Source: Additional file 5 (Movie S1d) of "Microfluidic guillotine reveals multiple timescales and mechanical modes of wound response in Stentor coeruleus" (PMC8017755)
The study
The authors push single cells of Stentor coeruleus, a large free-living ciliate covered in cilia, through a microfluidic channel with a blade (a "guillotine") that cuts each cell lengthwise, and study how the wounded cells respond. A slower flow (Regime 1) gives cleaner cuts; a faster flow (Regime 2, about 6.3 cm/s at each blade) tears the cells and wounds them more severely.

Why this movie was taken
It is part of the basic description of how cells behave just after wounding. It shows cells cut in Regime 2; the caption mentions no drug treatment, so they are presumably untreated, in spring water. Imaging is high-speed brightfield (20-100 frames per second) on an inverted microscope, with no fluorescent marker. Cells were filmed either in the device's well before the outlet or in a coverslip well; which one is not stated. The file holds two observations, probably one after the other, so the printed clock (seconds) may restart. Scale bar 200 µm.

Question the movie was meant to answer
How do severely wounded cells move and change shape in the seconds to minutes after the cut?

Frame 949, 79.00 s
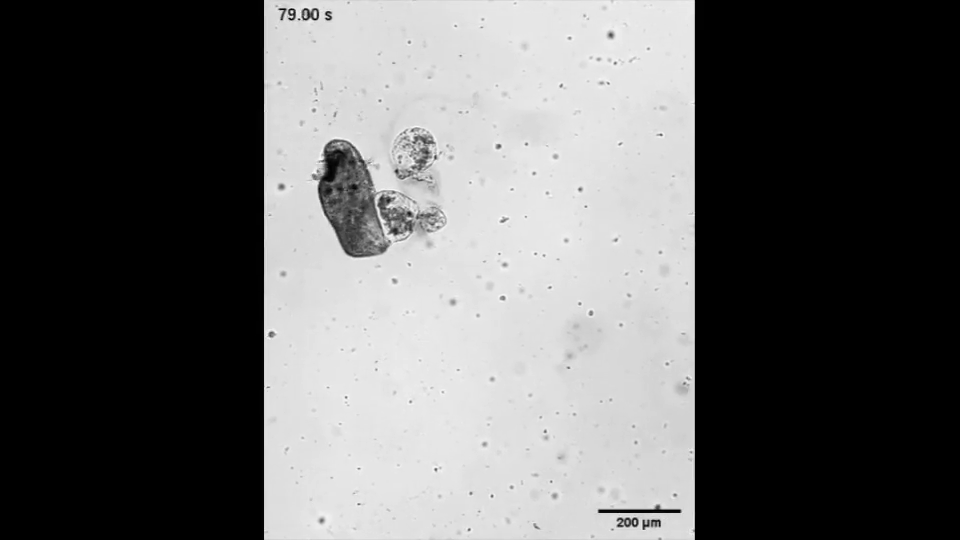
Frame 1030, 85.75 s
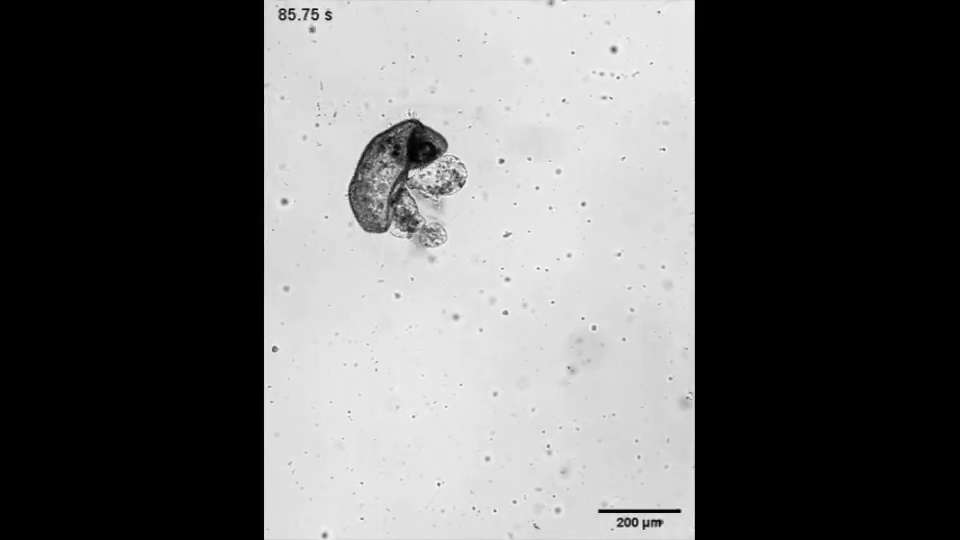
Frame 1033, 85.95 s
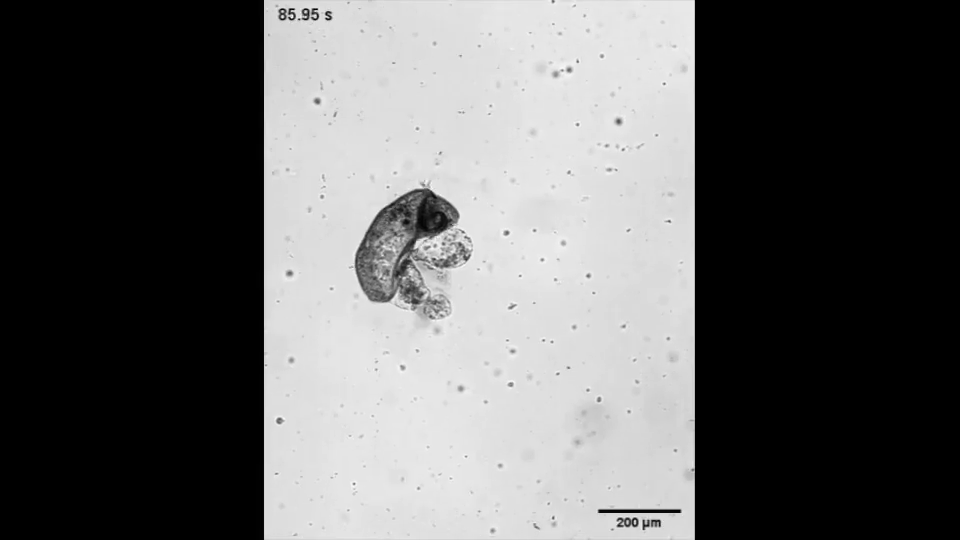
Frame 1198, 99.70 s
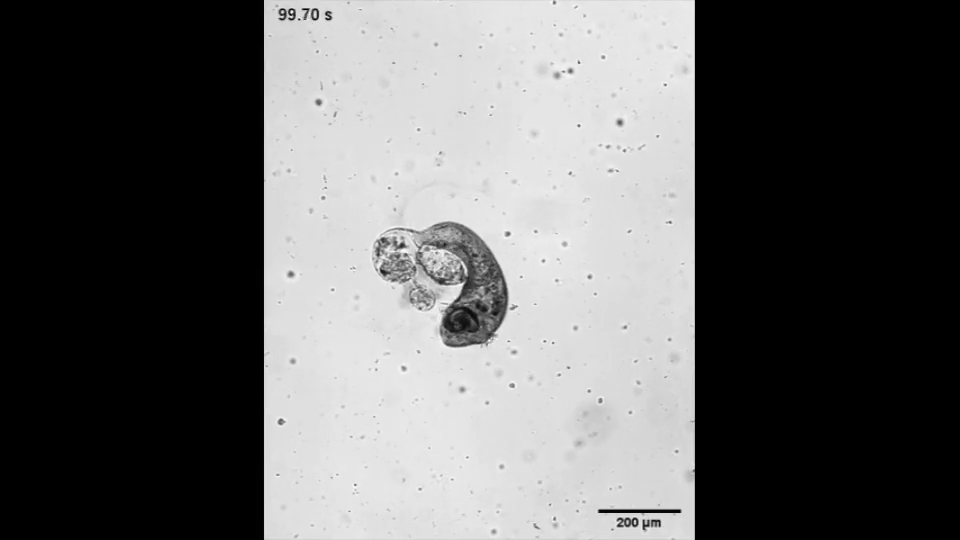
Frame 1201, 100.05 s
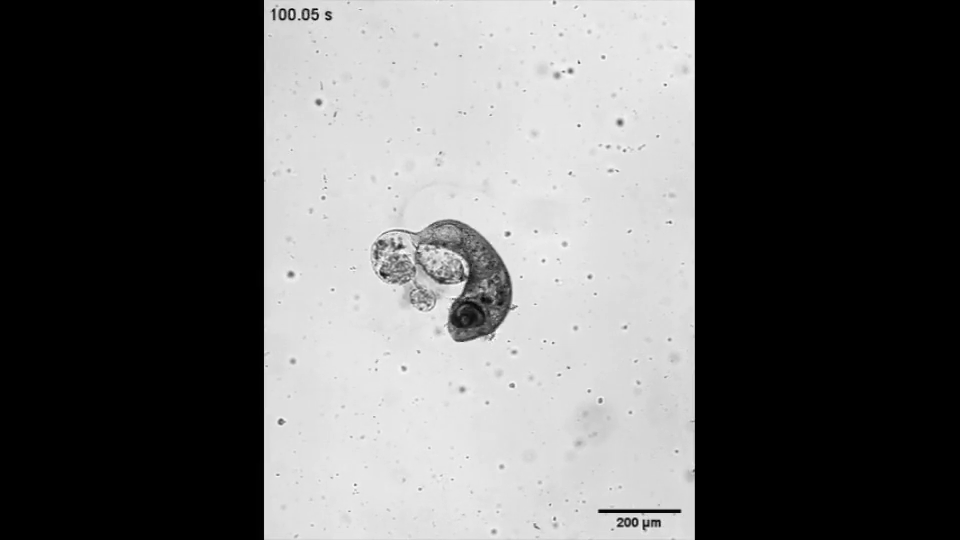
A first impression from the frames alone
The cortical rim narrows from a broad collar to a neck, including while the body is almost still. Frames show: at 70-76 s the dark cortex ends at a smooth, sharp edge about as wide as the body around the pale sac. By 97.5-100.5 s that junction is a narrower, indented neck, and the last indentation develops while the body barely turns. Inference: if pulling is weak during the stall, the narrowing may come from a contractile or elastic cortical rim closing like a purse string, separate from the ciliary tug that finally parts it. Rolling, and the sac lying folded against the flank at 79-86 s, hide part of the sequence.

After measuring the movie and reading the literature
Wounded cell's rim narrows before it breaks free
In both cut Stentor fragments in this movie, the junction with the stuck, spilled cytoplasm shrinks to a thin neck before it breaks; in one of the two it also shrinks while the cell looks still, but that cell is still creeping, so the movie cannot show that the rim closes by itself.

What could not be tested comes first: rim width in three dimensions, labelled cortex, and cells unable to pull. The movie cannot decide between traction and an actively closing rim.

After a severe cut, each fragment is tethered to a pale sac of spilled cytoplasm. In 2 of 2 fragments of this movie the junction narrows before it breaks. In the fragment with the oral coil, the rim starts about as wide as the body, roughly 120 µm by eye. Its width to a fixed point is then 60 µm (frame 1126), 54 (1168), 52 (1186), 43 (1198) and 19 (1243), and it has parted by 1246. The first reader's observation is therefore right, including a 9 µm dip at 1186-1198, before the large body jump at 1198-1204. That dip is one event in one fragment.

The inference of weak pulling is only partly right. Tail patches move through the image at 5-11 µm/s in the quiet phase, but the sac moves too, and the distance between them grows by only about 8 µm over frames 1144-1189. During the dip the coil speeds up from 2.6 to 6.1 µm/s and one tail patch from 7.1 to 10.5, so the dip is not independent of motion.

Several measurements speak against simple stretching. Within the quiet phase, narrowing and speed are uncorrelated, and the fits leave some narrowing at zero speed. In the first fragment, width stays near 70-80 µm at almost constant distance, then collapses to 24 µm in about a second with little extra distance. One measurement speaks against slow closure: with a reference that follows the second sac, width is flat at 1144-1189. Projection and overlap by that sac limit all widths, and a tilt may add to the dip.

Slow traction with turning remains the best reading, about 60%; passive pinching about 15%, projection about 13%, active closure about 8%. That cilia supply the force is inferred, supported by the paper's nickel result.

A thin connection is also seen in the twisting movie, 1 of 3 other movies; the contraction and retrieval movies are not tests.

The source paper already describes pulling with a thin fibre and twisting with pinching, shows the first fragment in Fig. 3c, and draws the narrowing in Fig. 5d. It names a purse string as a possibility, without actin staining. The images of Fig. S1-S6 were not seen. What remains new is a width time course and one unexplained dip: a small addition to a described behaviour.

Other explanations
(1) Roll or tilt changing the projected rim, with overlap by the second sac: about 13% as main cause, more likely as a contributor to the late dip. For: width depends on reference, earlier rolls, rim band blurs by 1198, tail texture changes at 1198-1204. Against: coil view stable until 1198 (correlation 0.91-0.98 from 1138), and the neck really parts.
(2) Local active closure of the cortical rim: about 8%. For: dip local to the outer edge and before the jump; nonzero intercepts. Against: motion rises during the dip; slow narrowing vanishes with the moving reference; one event, no marker.
(3) Passive elastic or surface-tension pinching: about 15%. For: sacs become round; the first fragment's sudden collapse at modest added distance. Against: not separable from traction here.
(4) Splice or stage artefact: under 3%. Jumps at 1030-1033 lie outside the quiet phase; the clock gap at 1198-1201 follows the dip.

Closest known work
PMC8017755 (opened, source; nearest): same pulling mode, with thin fibre and pinching. Left as new: a neck-width time course in one fragment and one brief dip before its jump. PMC13525611 (opened, word search): Stentor wound-survival screen; no detected effect of actin or Cdc42 knockdown, incomplete knockdown possible; does not measure rim closure. PMC8511388 (opened, word search): Stentor regeneration review; centrin-like cortical fibres, no pinching rim in the passages returned. Rotokinesis in Tetrahymena (the source's ref. 43, not opened): cilia-driven rotation severs the bridge between dividing cells (as described). Xenopus actomyosin purse string (not opened, cited): active ring closure in another cell.

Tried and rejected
Speed from coil segmentation was noisy and was replaced by patch tracking. Extrapolating narrowing to zero speed gave -0.65 to -0.88 µm/s, not trusted because the reference drifts, but not evidence for traction either. Some contour values were wrong, probably from debris or a background line (a check at x=400; a check, depth 20.9 at 1090). One script failed. First-fragment distances use hand-placed centres. The twisting movie was judged by eye.
Corrected from my first report: I had said that the coil and flank were not faster during the dip; a check shows the coil 2.6 to 6.1 µm/s. I had called the tail motion "away from the sac at 5-11 µm/s"; that is motion in the image, and the distance to the sac grows far more slowly.

